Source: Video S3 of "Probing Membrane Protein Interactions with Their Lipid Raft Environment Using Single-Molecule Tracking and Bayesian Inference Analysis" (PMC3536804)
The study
The authors follow single receptors of the Clostridium perfringens ε-toxin in the membrane of confluent live MDCK (dog kidney) cells at 37°C, and infer from the tracks the diffusivity and the interaction potential acting on the receptor.

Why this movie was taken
It is an example of the raw recordings behind the tracks. Bright spots are light from non-blinking europium-doped vanadate nanoparticles (30–50 nm) coupled to ε-prototoxin, which binds the receptor but cannot form oligomers; the cells themselves are not stained. The caption says only "a receptor"; that it is the ε-toxin receptor, with no enzyme added, is inferred from the text. Single panel, wide-field, 63× objective, about 20 images per second. Pixel 254 nm, so the 116-pixel field is about 29 µm if not rescaled. The printed clock runs from 0.00 to 89.55 s; many file frames are repeats. The paper does not explain the white circle; it presumably marks the spot of interest.

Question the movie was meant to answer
How does the position of a single labelled receptor change over time?

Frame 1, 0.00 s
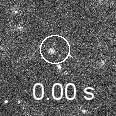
The ε-toxin receptor sits in the plasma membrane of a living MDCK epithelial cell, where thermal motion moves it among lipids and proteins. From other work, ε-toxin binds in cholesterol- and sphingolipid-rich raft domains; activated toxin then assembles there into heptameric pores. The prototoxin used here still carries the peptide that blocks assembly, so each label should report a receptor's movement without pore formation. A free receptor would wander ever farther, whereas one held by a raft would keep returning to a small area; the shape of its track reveals its diffusivity and the potential confining it. The europium nanoparticle does not blink, so the receptor can be followed for a long time.

At the start, labelled receptors are sparse: a handful of separate spots stand above the noise, and the unstained cells show no borders. The circled receptor gives a dim, broad spot, off-centre in a ring about 7.5 µm wide, so the ring is not a membrane domain. Its breadth reflects optical blur and perhaps defocus, not receptor size. Sharper spots elsewhere probably lie nearer focus, though some could be particles stuck nonspecifically. One frame cannot show whether any receptor is mobile or confined.

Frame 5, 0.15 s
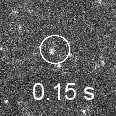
The circled receptor stays essentially where it was over these 0.15 s: its spot is slightly more compact, but its centre shifts by only about 0.1 µm, which this noisy image can barely resolve. That is too short a time to reveal confinement. From other work, ε-toxin receptors diffuse at roughly 0.1 µm²/s inside their domains, so even a free one would typically travel only about 0.25 µm in this interval. A receptor held by a raft, one diffusing freely and a stuck particle would all still look alike.

The labelled receptor just outside the ring may have moved about 0.3 µm toward it, a plausible thermal step, but its outline is ragged enough that noise could explain the shift. The other brighter spots hold their positions, so the cell sheet is not drifting noticeably. Some of the faintest spots sink into the background; because the label does not blink, low signal or defocus is likelier than loss of a receptor.

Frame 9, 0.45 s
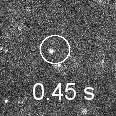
The circled receptor still stays close to home: over these 0.3 s its centre shifts by about 0.2 µm, less than one camera pixel and close to what this noise allows us to resolve. At the 0.1 µm²/s quoted earlier, free diffusion would typically carry it about 0.35 µm, so the small shift fits slow wandering, a raft-held receptor or simple chance. The compact spot at the lower left barely moves, so drift of the cell sheet is not hiding larger motion; that particle may be on an immobile receptor or stuck.

The label just outside the ring does not continue toward it, which weakens the earlier hint of a step. Its light instead spreads into a haze, probably from defocus as the membrane shifts in height, or from motion during the exposure. The label at the far right almost vanishes midway and then returns faintly; with a non-blinking particle, weak signal or defocus is likelier than unbinding.

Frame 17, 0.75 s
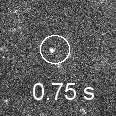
The circled receptor now takes a small step, probably one of the random thermal moves expected of a protein in a fluid membrane. It holds its place for the first half of the interval, then shifts by about 0.3 µm, more than one camera pixel and clearly larger than the roughly 0.05 µm by which this signal can be misplaced along each axis. The steadier particle at the lower left moves only about 0.1 µm, so drift of the cell sheet does not explain the step. Free diffusion would give a similar step, so confinement is still undecided. From other work, the raft domains holding this receptor cover a few tenths of a square micrometre, so at 0.1 µm²/s it would need about a second to explore one and begin meeting its edges.

The label just outside the ring tightens from its haze and then dims in place, which favours a focus or signal change over fast motion. The far-right label also dims but is still detectable at its place, so its receptor has not left.

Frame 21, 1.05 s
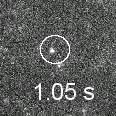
The circled receptor is probably jostling within a small patch of membrane. It moves about 0.5 µm in the first 0.15 s, then comes back to within about 0.1 µm of its start. The lower-left particle moves only about 0.1 µm during the outward move, and the label just outside the ring shifts the other way, so drift of the cell sheet does not explain it. The step is twice the typical 0.25 µm expected and well above the localisation error, so it is probably a rare thermal step. A raft domain of a few tenths of a square micrometre would be roughly 0.6 µm across, so the receptor could make such an excursion without leaving it. The return fits a restoring potential, but a free random walk also reverses often, so one return cannot prove confinement.

The lower-left particle dims by more than half over this first second but keeps its place to within about 0.2 µm. Several other labels dim over the same time, which points to a shared change in focus or recording rather than separate unbinding events.

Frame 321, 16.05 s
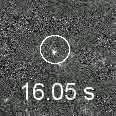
The receptor is confined: throughout these 15 s it wanders within a patch of membrane about half a micrometre across and never strays more than about 0.7 µm from the middle of its range. Its mean squared displacement rises for the first few tenths of a second and then levels off near 0.09 µm², as expected when a restoring potential turns back a receptor that diffuses at about 0.1 µm²/s or faster. Uniformly slow diffusion would not level off, and a free receptor at that rate would have travelled about 2.5 µm; this one ends only about 0.7 µm from its earlier place. The patch matches the raft domain of a few tenths of a square micrometre described in other work, where nearly all tracks of this receptor fit confinement by a spring-like potential (PMC3869729).

The middle of the patch has crept by about 0.5 µm relative to the neighbouring labels, so the domain itself probably moves slowly. The lower-left particle and the label beside the ring stay within about 0.3 µm of their places, so drift of the cell sheet explains little of this.

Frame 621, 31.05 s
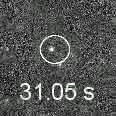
The receptor stays in its domain for another 15 s, still diffusing quickly inside it but not escaping. Until about 30 s it keeps to a patch only about half a micrometre across, with typical steps near 0.2 µm per 0.15 s and a mean squared displacement that levels off near 0.07 µm². Fast local motion with a ceiling on its spread argues against both uniformly slow diffusion and a stuck particle. Around 30 s its range shifts sideways by about 0.4 µm within roughly a second, which largely accounts for its lying about 1 µm from its place at 16 s. That small shift may be a move to another part of the same domain or a displacement of the domain itself; it is too short to call an escape.

The lower-left particle and the label beside the ring move less than 0.2 µm over the same time, so sheet drift is not responsible. A label near the left edge, present since the first second, also shifts by no more than about 0.3 µm, so its receptor appears to be held as well.

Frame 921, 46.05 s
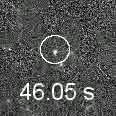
The receptor is still held, but its hold has loosened: it now ranges over a patch roughly 0.9 µm across, compared with about half a micrometre in the first 30 s. Its average step per 0.15 s grows from about 0.21 to 0.29 µm, and its mean squared displacement levels off near 0.2 µm² instead of 0.07–0.09. The receptor's signal is as strong as before and the lower-left particle barely jitters more, so noise does not explain the change. The domain has probably become larger or its restoring potential shallower; a loss of cholesterol or sphingolipid, or a change in the actin beneath, could do this, but nothing here reports either. In the last second the receptor roams about 0.7 µm, mostly in reversing steps of 0.2–0.4 µm, with a 0.6 µm jump at the end.

The middle of its range has moved about 0.6 µm since 31 s. The neighbouring labels all creep about 0.3–0.4 µm in a similar direction, so roughly half of that shift is shared drift.

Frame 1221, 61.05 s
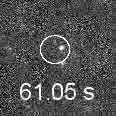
The receptor hops: just after 53 s it leaves the patch it has occupied since the start and crosses about 1.5 µm of membrane in about 0.45 s, in three successive steps the same way. It then settles at once into a new patch about 0.7 µm across and stays there to 61 s, jittering in steps that often reverse. The old site is empty afterwards and the new one was empty before, so one labelled receptor moved rather than one particle fading and another appearing. Before leaving it ranged even more widely than before, over about 1.1 µm, which fits escape from a weakened well.

So abrupt a crossing argues against a raft carrying the receptor slowly along; escape from one domain and capture by another fits better, and cholesterol-dependent cages that hold membrane proteins only temporarily are known from other work (PMC5057110). At 0.1–0.25 µm²/s, free diffusion would typically cover only 0.4–0.7 µm in this time, so the receptor probably met less friction outside its domain, or was pulled.

The other labels creep only about 0.3–0.4 µm over the whole 15 s and none jumps with it, so drift of the cell sheet is excluded as the cause.

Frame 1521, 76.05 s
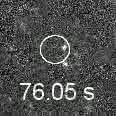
The receptor stays in its new patch for the whole 15 s and is confined again. It ranges over about 0.75 µm, never more than about 0.7 µm from the middle, and its mean squared displacement levels off near 0.15 µm²: a tighter hold than in the seconds before it left its old domain, but looser than in the first 30 s. The receptor has therefore been recaptured rather than set free. It makes no attempt to return to its old site, about 1.5 µm away.

It lies about 0.7 µm from its position at 61 s, against roughly 2.5 µm expected for free diffusion at 0.1 µm²/s. The label beside the ring moves almost the same distance in the same direction, and the left-edge and lower-left labels follow by roughly 0.3 µm. About half of the receptor's shift is therefore shared, perhaps from the cell sheet creeping or the stage drifting, and relative to its neighbours its patch has moved only about 0.3 µm.

It is not stuck: during the last second it jitters within about 0.6 µm, with steps that often reverse, while the label beside the ring ranges over about half that.

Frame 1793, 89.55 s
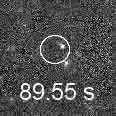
The receptor is still mobile and still held at the end of the recording. Near 78.5 s its range shifts by about 0.4–0.5 µm within a second or so, further from its original site, and it stays around that position afterwards, jittering over about 0.7 µm. The shift is far smaller than the earlier 1.5 µm hop and comparable to the patch itself, so it may be a move to a neighbouring part of the same domain, or a small displacement of the domain. The other labels show no such step, so sheet drift did not cause it.

After 13.5 s the receptor lies about 0.5 µm away, against roughly 2.3 µm for free diffusion at 0.1 µm²/s; a free receptor would end this close only about one time in twenty. In the last second its reversing steps are mostly 0.25–0.5 µm. The label beside the ring ranges over only about 0.3 µm, so localisation noise alone does not explain that motion.

Overall, the receptor rattles quickly inside a raft-like domain, escapes once, and is caught again nearby. The shape and stiffness of the potential cannot be read by eye and need a fit to the track.

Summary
The ε-toxin receptor moves thermally in the plasma membrane of a living MDCK cell, held in a small patch that is probably a raft domain. From other work, ε-toxin acts through cholesterol- and sphingolipid-rich domains, and nearly all tracks of its receptor fit spring-like confinement (PMC3869729); the prototoxin label cannot assemble pores. For the first 30 s the circled receptor keeps to a patch about half a micrometre across. From about 31 s it ranges more widely, over roughly 0.9 µm. Just after 53 s it crosses about 1.5 µm in about 0.45 s, then stays confined in a new patch about 0.75 µm across, with one smaller shift of 0.4–0.5 µm near 78.5 s.

The field also drifts slowly. Seven other labels, all present from the first second, creep about 1.3–1.7 µm in similar directions, mostly after 30 s, so about half of the receptor's net shift of roughly 3 µm is shared.

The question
Largely answered. The receptor's position fluctuates quickly within a confined patch, changes abruptly once, and fluctuates around the new place. Its mean squared displacement levels off within about a second at 0.07–0.09 µm² before 30 s, near 0.2 µm² from 31 to 46 s and near 0.15 µm² after the hop, while the localisation error (about 0.05 µm per axis) would add only about 0.01 µm². Short-time motion suggests a diffusivity of roughly 0.1–0.25 µm²/s, a rough value because images are 0.15 s apart. Relative to the other labels it ends about 1.4–1.8 µm from its start, against 6 µm expected for free diffusion at 0.1 µm²/s. The exact potential needs inference on the full-rate track, and the movie does not show what makes the well.

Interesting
1. The receptor hops once, about 1.5 µm in 0.45 s, and is recaptured. The event is clear: no other label jumps, the new site was empty before and the old one is empty after. Free diffusion at 0.1–0.25 µm²/s would rarely cover that distance so fast, so lower friction outside the domain or a pull from the cytoskeleton are guesses. Full-rate tracks of many hops, with and without actin disruption, would test them.

2. The hold loosens before the escape. Average steps grow from 0.21 to 0.29 µm at about 31 s, some 20 s before the hop, with no comparable change in signal or in the lower-left particle. The widening is well supported in this one track; that it made escape easier is plausible but unproven. A raft-lipid marker imaged alongside would show whether the domain itself changed.

3. The label beside the ring jitters about half as much as the circled receptor in the last seconds. Its domain could be tighter, or its particle could bind several receptors: in a related study about three toxins were coupled per particle (PMC3869729). Confidence is moderate to low. Particles carrying one toxin each would test this.

4. The shared creep would be about 60 µm/h, which I guess is fast for a confluent sheet, so stage drift is favoured. The labels differ from one another by up to about 0.6 µm, so some also move on their own. Particles fixed to the coverslip would separate the two.

